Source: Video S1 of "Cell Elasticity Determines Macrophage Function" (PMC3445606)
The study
The authors culture macrophages on polyacrylamide gels of different rigidity, or treat them with LPS, IFN-γ, cytoskeletal inhibitors or substrate stretch, and measure cell elasticity, phagocytosis, actin and the cytokine response.

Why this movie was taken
It is the soft-substrate member of a set of live movies of cells on gels of different rigidity. It shows murine macrophages (the mouse line used in the paper is RAW 264.7; the caption does not name the line) on a less rigid gel, 1.2 kPa, described as close to normal lung tissue. Gels in the paper are coated with poly-L-lysine so that cells attach. No treatment or added beads are mentioned for this movie. Single panel, greyscale transmitted light with no fluorescent marker; probably DIC, which the paper uses for similar still images, but this is not stated for the movie. Black arrows were added by the authors to point at cells. Scale bar 10 µm. Frame interval and total duration are not given, and many frames in the file are repeats.

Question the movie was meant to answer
What do the surface and outline of macrophages do over time on a soft substrate, without added stimulus?

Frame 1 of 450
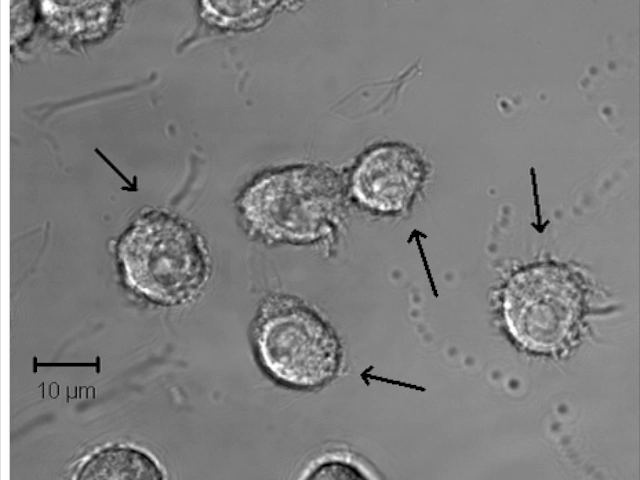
These macrophages are resting on a gel about as compliant as lung, and most have stayed compact, roughly 13-16 µm across, with little spreading. A macrophage's shape reflects a balance between its actin cortex, which myosin II keeps under tension, and actin polymerisation, which pushes the membrane out into ruffles and filopodia. Adhesions let the cell pull on its substrate. In many adherent cells a soft substrate yields to that pull, so adhesions and stress fibres mature poorly and the cell stays rounder and softer. Bone marrow-derived macrophages on very compliant gels are likewise rounder, yet carry more ruffles and folds (PMC8039395). Poly-L-lysine holds cells mainly by charge, so integrins may be only partly engaged here.

The surface is indeed elaborate: the cell farthest to the right bristles with fine projections, while its arrowed neighbours carry shorter folds and spikes. These are probably actin-based filopodia and ruffles, and they draw on the folded membrane reserve that macrophages use for spreading and engulfing. A smooth dark rod meets the rightmost cell and a cell at the upper edge seems to taper onto another, but similar rods lie on the gel away from any cell, so neither need be a cell process. Round nuclei show through granular, vesicle-rich cytoplasm, and the central pair touch, which could be contact or a late division.

A single frame cannot show whether these protrusions are turning over. The movie tests whether unstimulated cells keep remodelling their edges or spread and polarise.

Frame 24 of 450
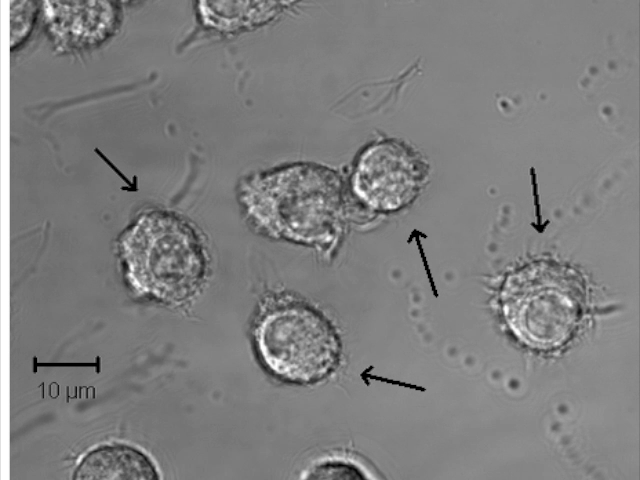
These unstimulated macrophages are continuously rebuilding their edges without spreading or migrating: every cell body keeps nearly its original place and footprint while the folds and spikes around it change. The larger cell of the touching pair pushes its free end out into a ruffled point, and its short lower process widens at the base into a taper. Its rounder partner loses its lower corner, unfolds a thin, veil-like sheet beside the contact and raises a thin loop on its upper margin. The leftmost arrowed cell shows a fine curved filament at its lower margin, which then gives way to a short, frayed fringe.

Such local turnover probably reflects Arp2/3-driven ruffling and bundled-actin filopodia, withdrawn when polymerisation slows and cortical tension or retrograde flow takes over. Protrusions that find little firm adhesion would fold back rather than become spread area, though stiffness cannot be separated from the poly-L-lysine coating here. The dark rod beside the rightmost cell does not change while that cell's own spikes do, and rods lying free on the gel hold equally still, so it is more likely part of the substrate, or material left on it, than an exploring filopodium.

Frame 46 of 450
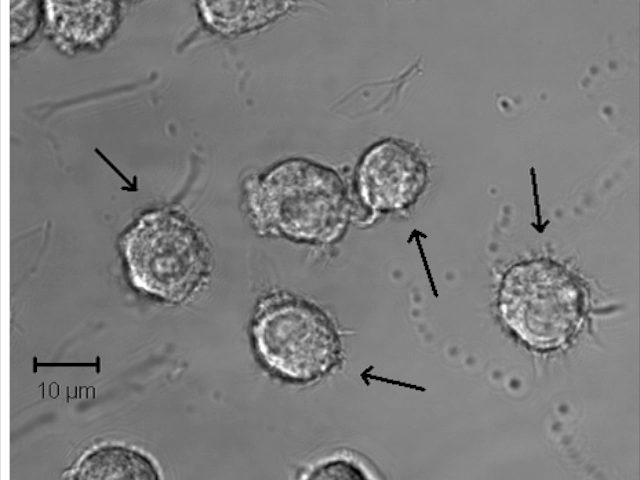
The larger cell of the touching pair takes back its lower process and rounds up. The process first swells into a blunt, lobed tip, then is almost gone, leaving only faint short threads that may be retraction fibres. The withdrawal comes late and in one step, as expected if a weak attachment let go and cortical tension pulled the membrane in, although actin disassembly alone could do the same. Ruffles now sit as a cap on its free end against a smooth, rounded body, so protrusion is locally polarised without moving the cell.

The veil under the contact draws in to a compact fold that still appears to link the two cells. The lower arrowed cell extends a straight spike about 2.5 µm long, probably a bundled-actin filopodium, while the leftmost loses most of its lower fringe. Gain and loss on neighbouring cells argue for independent local turnover rather than a shared contraction. The rightmost cell reshuffles its short spikes while the rod beside it stays fixed.

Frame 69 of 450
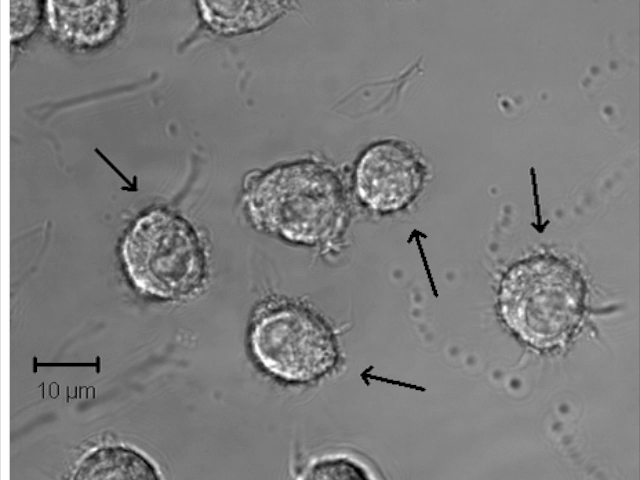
The larger cell of the touching pair protrudes again where it had just withdrawn. The faint threads left at its lower margin thicken, then become a branched tuft of short fingers about 2-3 µm long. Actin assembly has probably restarted at a site that kept some attachment or nucleating machinery. Some of the threads I called possible retraction fibres may instead have been new filopodia. At its free end, the ragged ruffles give way to fewer, rounder lobes, which could be curled folds or small blebs.

The fold under the contact shrinks away and its rounder partner becomes smoother. The visible link is lost, though the cells stay beside each other, so that fold was probably not a lasting bridge.

The lower arrowed cell's spike survives but swings upward and frays at its tip, suggesting a filopodium not firmly fixed along its length. The leftmost cell narrows into a smoother oval, while the rightmost grows short spikes below the fixed rod at its side. The cells still remodel independently, without net spreading.

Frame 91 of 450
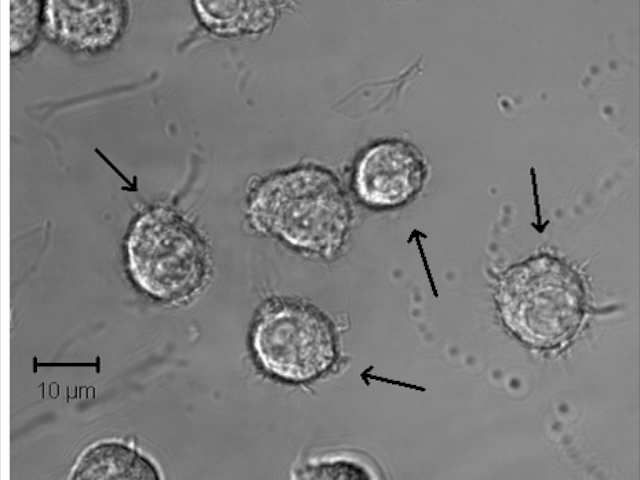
The larger cell of the central pair converts its tuft of fingers into a broader protrusion and then absorbs it. The fingers first shorten and spread sideways, then merge into a rounded lobe or fold, and finally leave a blunt corner continuous with the cell body. Probably the bundled actin was replaced by a branched network that filled in between the fingers before cortical tension drew it back, although a small bleb could look similar. Repeated protrusion and withdrawal here suggests a persistent active site that does not mature into stable spreading.

The lower arrowed cell's spike broadens into a small, outlined paddle, either a membrane veil forming on the filopodium or the filament buckling into a loop. Fine spikes also appear beneath this cell and on the leftmost cell's upper margin. The rightmost cell gathers spikes at its upper left shoulder. Footprints remain nearly constant.

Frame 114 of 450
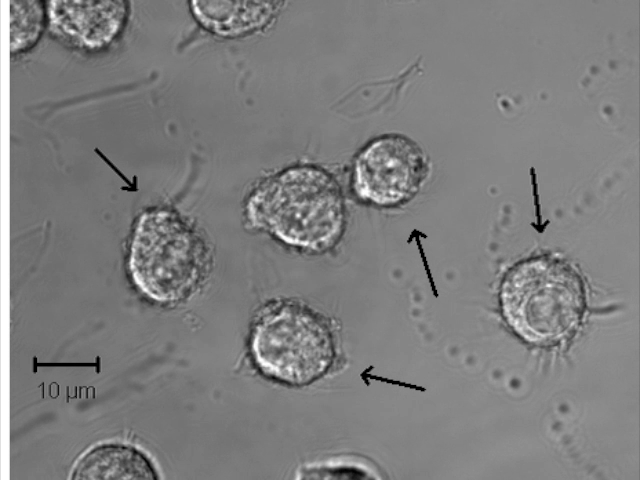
The macrophages keep relocating their protrusive activity around margins that otherwise stay in place. The rightmost cell loses most of the spikes at its upper left shoulder and grows a row of fine, roughly parallel spikes, about 3 µm long, from its lower margin. These are probably filopodia, their growth favoured by local activation of actin-nucleating and bundling machinery.

The lower arrowed cell first narrows its paddle to a small knob, then draws it almost completely in, while a pointed, veil-like fold persists lower on the same side. That withdrawal shows the paddle did not become stable spread area, but cannot tell a collapsing veil from a shortening looped filament. The larger central cell smooths its former lower corner and keeps a narrowed, ruffled snout at its free end, so that end is now the more lasting protrusive site. The leftmost cell narrows its upper end into a pear shape as its opposite flank becomes frayed, probably through local changes in cortical tension and ruffling; its nucleus also becomes less distinct, which may just be a focus change.

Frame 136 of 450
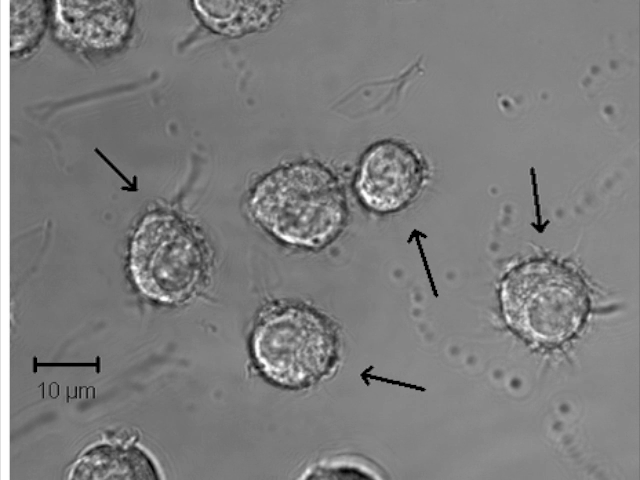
The larger central macrophage absorbs the ruffled snout at its free end: the snout stays pointed at first, then blunts and merges into a smooth, egg-shaped margin. This protrusion was therefore temporary too, not the lasting site I suggested. Probably branched-actin assembly slowed and cortical tension drew the fold in. Its rounder partner narrows slightly and the gap between them opens, as its far margin becomes spikier.

The lower arrowed cell likewise takes back its remaining veil, leaving a short fringe. Protrusion rises elsewhere: a cell at the lower edge turns fine spikes into a crown of looped folds about 3 µm high, probably dorsal or peripheral ruffles, though a small cluster of blebs is possible. Closure of such ruffles can take up fluid, but no vesicle is seen forming here.

The leftmost cell first pinches near its upper end, then relaxes into an oval with a spiky flank. Its nucleus becomes distinct again, so its earlier fading was reversible and fits a change in focus or cell height. The rightmost cell reshuffles its short spikes.

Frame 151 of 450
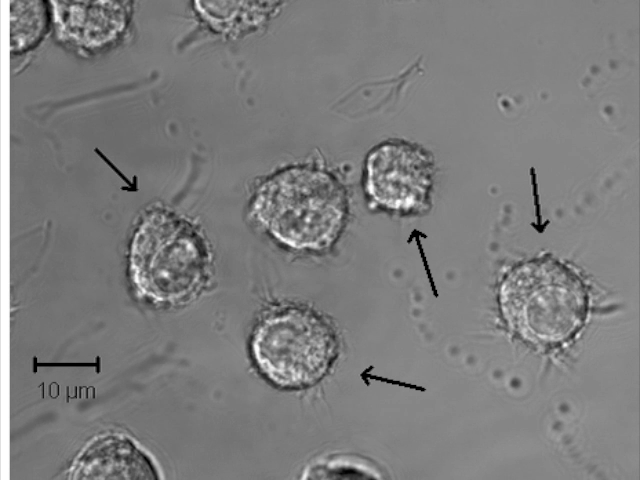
The rounder partner of the central pair switches from a quiet, smooth margin to vigorous local protrusion while edging about 1 µm away from its neighbour. It first narrows and puts out a small knob at its lower margin; more lobes and a pointed corner follow, leaving the cell almost square. Probably actin ruffling restarts along that side and spreads the cell locally, though the rounded knobs could be blebs pushed out where cortex and membrane separate. A thin strand spans the widening gap midway through, then fades, so the pair may have kept a fine adhesive tether after the larger fold disappeared, or it may be a newly formed filopodium.

The crown of folds on the lower-edge cell collapses back into a smooth dome, confirming that it was transient. Meanwhile the larger central cell raises a pointed fold almost 3 µm high on its upper margin, and the lower arrowed cell grows fine spikes beneath its body. Even smooth margins thus remain able to protrude, without added stimulus.

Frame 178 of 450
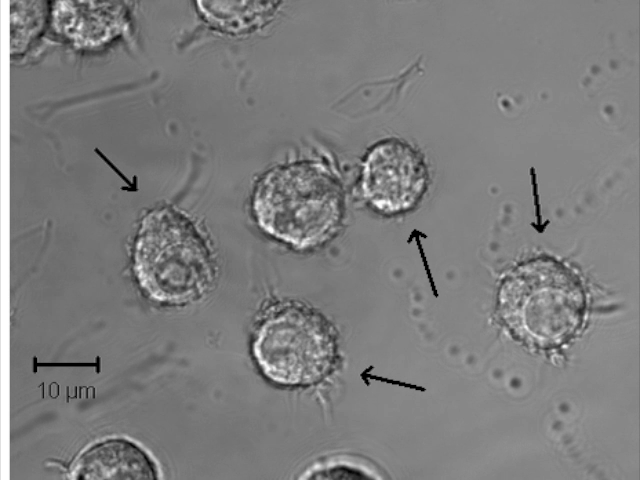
The larger central macrophage turns its single upper fold into a broad spray of protrusions. The pointed fold first leans toward the neighbouring cell, then curls into a small loop, and late in the interval gives way to fine, hair-like folds fanning across the upper margin, while the rest of the outline becomes rounder. Probably a ruffle, built by branched actin, curled back for lack of firm adhesion before assembly restarted along a wider stretch of cortex; a fold tipping through focus could exaggerate how abruptly the fan appears.

Its partner absorbs its corners and rounds up again, so its burst of protrusion did not become lasting spread area. A short fringe now reaches into the gap, suggesting renewed contact, though whether it joins both cells is unclear.

The lower arrowed cell gathers its fine spikes into a tuft about 5 µm long, possibly through filopodia converging. The rightmost cell replaces most of its lower spikes with a small looped fold.

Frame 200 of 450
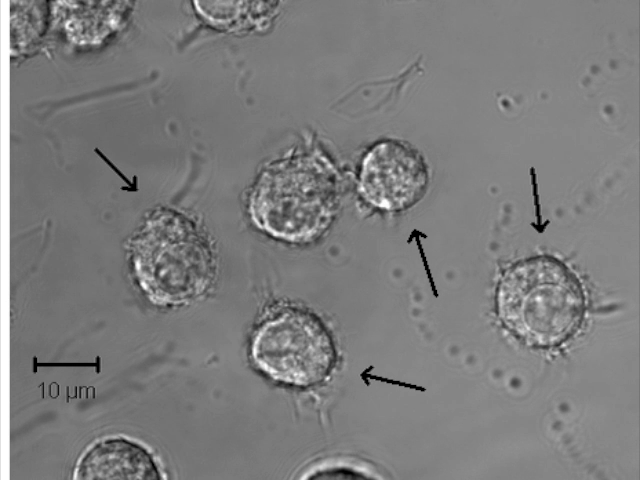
The central macrophages re-establish a fine link across their gap, while protrusive activity narrows on one cell and restarts on the other. The larger cell draws its fan of fine folds into a pointed tuft, with a sheet-like fold sloping toward its neighbour; probably neighbouring ruffles collapse together as their actin is remodelled. The short fringe in the gap becomes a granular strand that now appears to reach both cells, perhaps interlocked filopodia or a membrane tether. Its partner pushes out a small lobe beneath this contact, which soon shrinks to short spikes beside an otherwise smooth body.

The lower arrowed cell splays its tuft into separate strands as its nearby flank smooths, so the earlier convergence was not lasting. One cell at the upper edge develops a cluster of rounded, clear lobes, which could be blebs or looped ruffles, while the cell at the lower left edge loses its thin process. The rightmost cell's looped fold shrinks to short spikes.

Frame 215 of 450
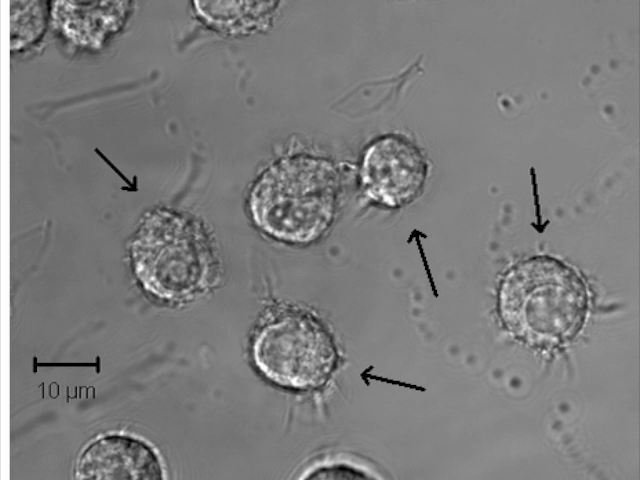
The larger central macrophage takes back most of its upper protrusions while keeping the fine link to its partner. Its sloping shoulder fold draws in and its pointed tuft thins to one leaning fold, then is replaced by a low crown of short points, leaving a rounder outline. The link changes from a granular strand to a thin, looped thread with a faint veil beneath it; the loop curves over a dark spot fixed on the gel, which may exaggerate its shape. Outlasting the folds around it suggests adhesion at both ends, though fusion of the two cells cannot be inferred.

The partner shifts slightly less than 1 µm away from its lower margin, where oblique fibres lengthen. These could be retraction fibres left as the body moved, or new filopodia.

The leftmost cell swells a thin, veil-like lobe from its flank late in the interval, probably a ruffle. The rightmost cell extends new spikes about 4 µm long below. The upper-edge cell's rounded lobes subside to a short fringe, so they were transient, as either blebs or ruffles would be.

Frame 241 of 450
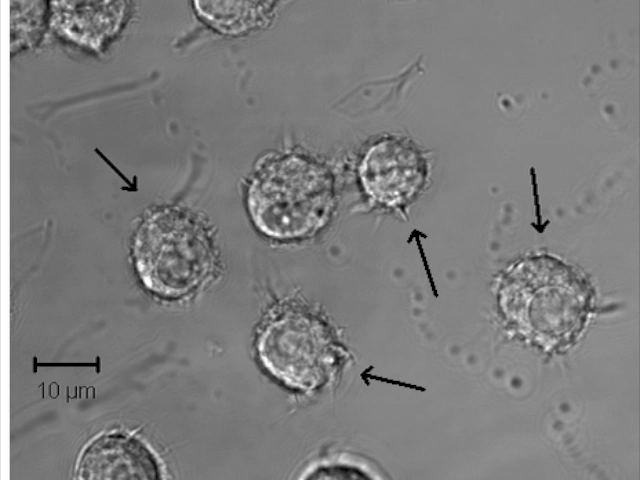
The lower arrowed macrophage shifts its protrusive activity from its underside to its flank. Its long lower spikes shorten to a sparse fringe while a small point beside them thickens and, late in the interval, becomes a hooked fold reaching about 2-3 µm outward. Probably branched actin is building a ruffle here as the bundled filaments of the filopodia are withdrawn, though folding of existing spikes could contribute.

The central pair keep material between them, but the looped thread breaks into short granular pieces around a dark spot that stays fixed on the gel, so the continuity of the link is now uncertain. The partner grows short pointed spikes from its smooth lower margin, then becomes bristly all round; the larger cell trades its crown for a rounded lobe, either a curled ruffle or a bleb.

The leftmost cell's veil shrinks into a spiky fringe, and the rightmost cell's lower spikes shorten. Several margins look spikier together at the end, which may partly reflect a focus change rather than coordinated activation. None of this becomes lasting spread area.

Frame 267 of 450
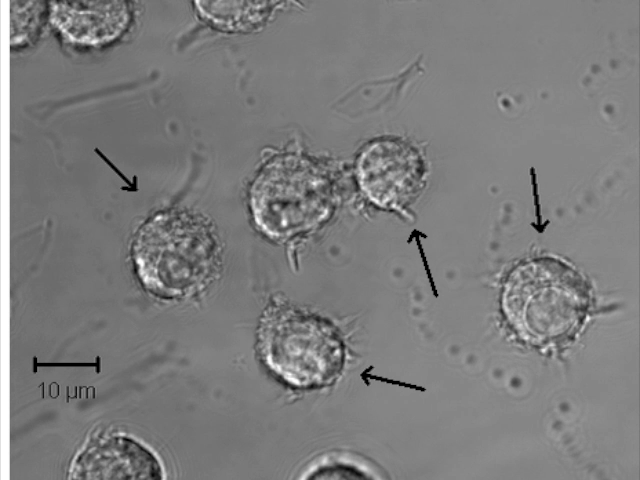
The larger central macrophage opens a new protrusive site on its quiet lower margin. A small nub appears there and lengthens steadily into a straight process about 4 µm long, whose two parallel edges suggest a narrow fold or paired filopodia rather than one thin filament. Gradual growth favours actin polymerisation over a retraction fibre, since the cell body does not back away. The process points toward the lower arrowed cell, but they do not touch and nothing here shows directed sensing.

That lower cell dismantles its hooked flank fold: the hook thins to a curved strand, straightens, then disappears, leaving splayed fine spikes. Meanwhile its upper end gathers into a blunt knob, making the body egg-shaped, so protrusion has again moved around the cell.

The central partner's pointed lower spike lengthens, then thickens into a blunt finger, probably as membrane fills in around a bundled core. Granular material still lies in the gap between the pair, and there is still no net spreading.

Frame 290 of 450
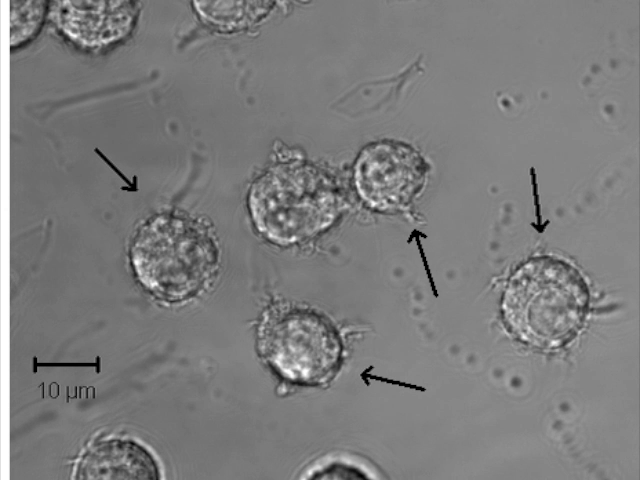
The larger central macrophage dismantles its new lower process while protruding at the opposite margin. The process shortens and splays into a lobed, veil-like fold, then shrinks to a low fringe; probably its bundled actin gave way to a branched network that was then drawn in. The upper margin meanwhile raises clear, ear-like loops that crumple into a cluster about 3 µm high, more likely curled ruffles than blebs because they are folded and irregular. On the side facing its partner, this cell tapers into a shoulder and the granular gap narrows. Tension along the link or local ruffling could do this; fusion is not shown.

The partner's blunt finger thins and frays, so its thickening did not last. The lower arrowed cell breaks its upper knob into spikes, gathers its splayed flank spikes into a straight, paired process about 4 µm long, and late on forms a small basal lobe. The rightmost cell loses most of its lower tuft. Footprints stay compact despite this exchange of protrusive sites.

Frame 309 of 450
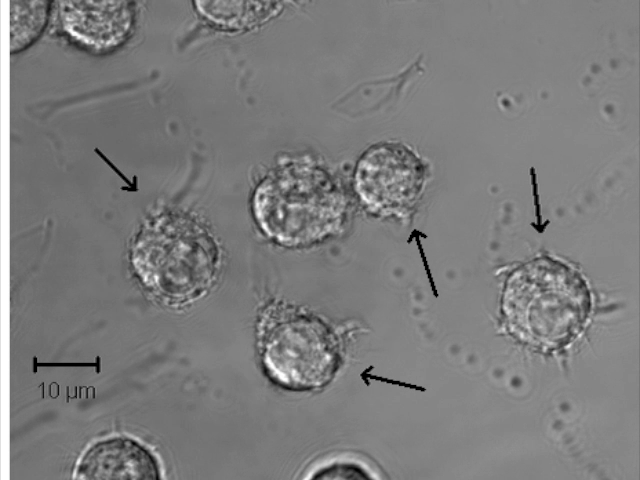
The larger central macrophage relaxes its taper toward its partner. The tapered shoulder and granular link persist through most of the interval, then the shoulder rounds up late and the link fades to almost nothing. Probably a weak adhesion let go and cortical tension pulled the shoulder in, although link material moving out of focus could look similar. The same cell absorbs its lower fringe, while its upper cluster of loops flattens into a broad cap of low folds. Its partner replaces the thin lower finger with a short, lobed fringe.

The lower arrowed cell takes back its basal lobe and gathers protrusion at the opposite end: a granular, spike-bearing cap builds above a smooth, rounded base, giving a teardrop outline. The body shifts just under 1 µm toward that base, away from the spikes, so this asymmetry is not forward migration. Its paired flank process bends into a curved, splayed fold but survives. The leftmost cell becomes fringed around more of its margin, and the rightmost regrows spikes below and at its shoulder.

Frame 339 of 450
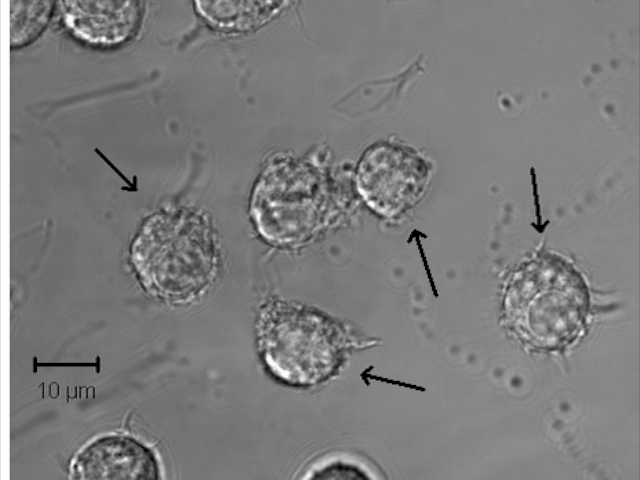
The larger central macrophage turns its protrusive activity toward its partner. A granular bulge swells on the facing side from early in the interval and spreads until it fills much of the gap, leaving the cell pear-shaped, probably by sustained ruffling there. The quick return of material at the contact means its earlier fading need not have been a complete detachment. Elsewhere the upper cap flattens, a thin balloon-like loop rises on the upper free side and is gone again, a small hooked fold forms lower on that side and mostly shrinks, and late on a clear, lobed fold stands up beside the gap.

The partner draws its fringe into a pointed lower corner, then largely absorbs it. The lower arrowed cell's flank fold splays and shortens before a straight spike regrows close by on a conical base, reaching about 5 µm, so this stretch of cortex is reused; bundled actin probably restarts there.

The rightmost cell raises an upper spike, and clear round spots appear late beside its nucleus. These could be fluid-filled vacuoles, but their sudden appearance also fits a focus change.

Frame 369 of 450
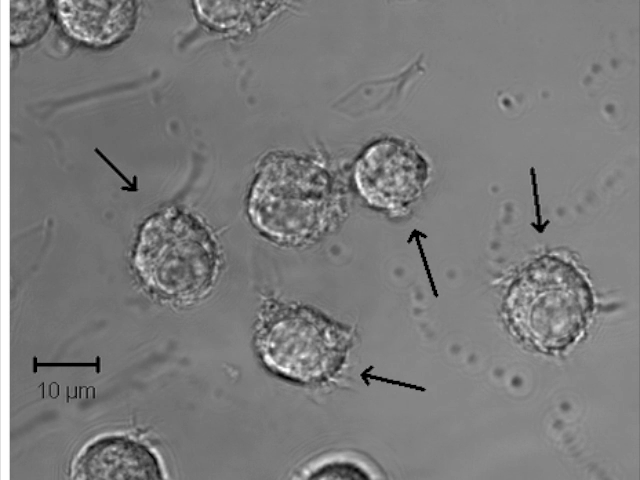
The lower arrowed macrophage dismantles its regrown flank spike: it bends and shortens onto its conical base, then the cone itself draws in late, leaving a crumpled corner while fine spikes appear beneath. Probably its bundled actin disassembled first and cortical tension then flattened the base, so reusing this site still did not make it a stable extension.

The larger central cell trims its bulge toward its partner to a granular fringe and becomes rounder; early on, a blunt finger pushes out beside the contact and is soon withdrawn. Its upper loop sharpens into a pointed fold, then dwindles to thin spikes. The gap still holds granular material, but a continuous link is no longer clear.

The partner inflates a smooth, clear lobe from its lower margin, which persists before crumpling into a small knob. Its rounded, nearly organelle-free look fits a bleb whose cortex reassembles and contracts, though a curved veil is possible.

The rightmost cell's clear spots largely fade, favouring a focus effect over lasting vacuoles, and its upper spike gives way to low folds.

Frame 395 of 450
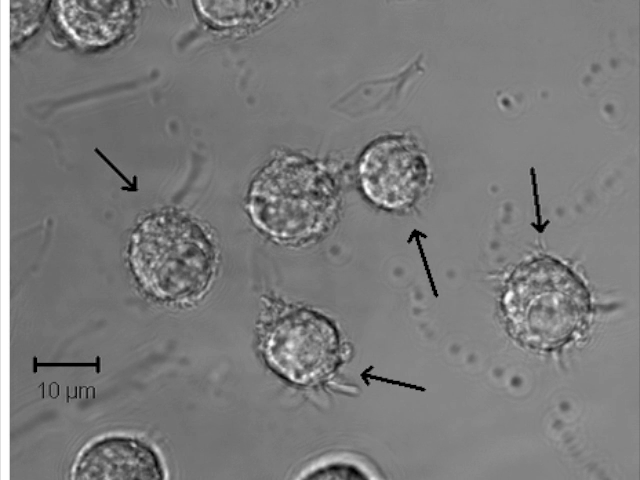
The lower arrowed macrophage absorbs its crumpled flank corner, then reuses the adjoining cortex for two different protrusions. The corner flattens first, leaving a smooth, rounded edge. Fine spikes beneath it lengthen into a straight process about 5 µm long with two parallel edges, probably paired filopodia or a narrow fold supported by bundled actin. Later a clear, rounded lobe about 2 µm across emerges just above. Its smooth outline suits a small bleb pushed out by cortical pressure, but a curled ruffle remains possible. The opposite upper corner keeps its pointed tuft.

The larger central cell's shoulder first draws out into a lumpy strand toward its partner, then recoils as the cell rounds up and the gap widens slightly. The strand passes over the dark spot fixed on the gel, which fills part of the gap, so firm contact with the partner is not certain. The partner reduces its knob to short spikes.

The leftmost cell loses its upper knob and flank spike, becoming a finely fringed oval; its less distinct nucleus may again reflect focus. The rightmost cell redistributes its short spikes.

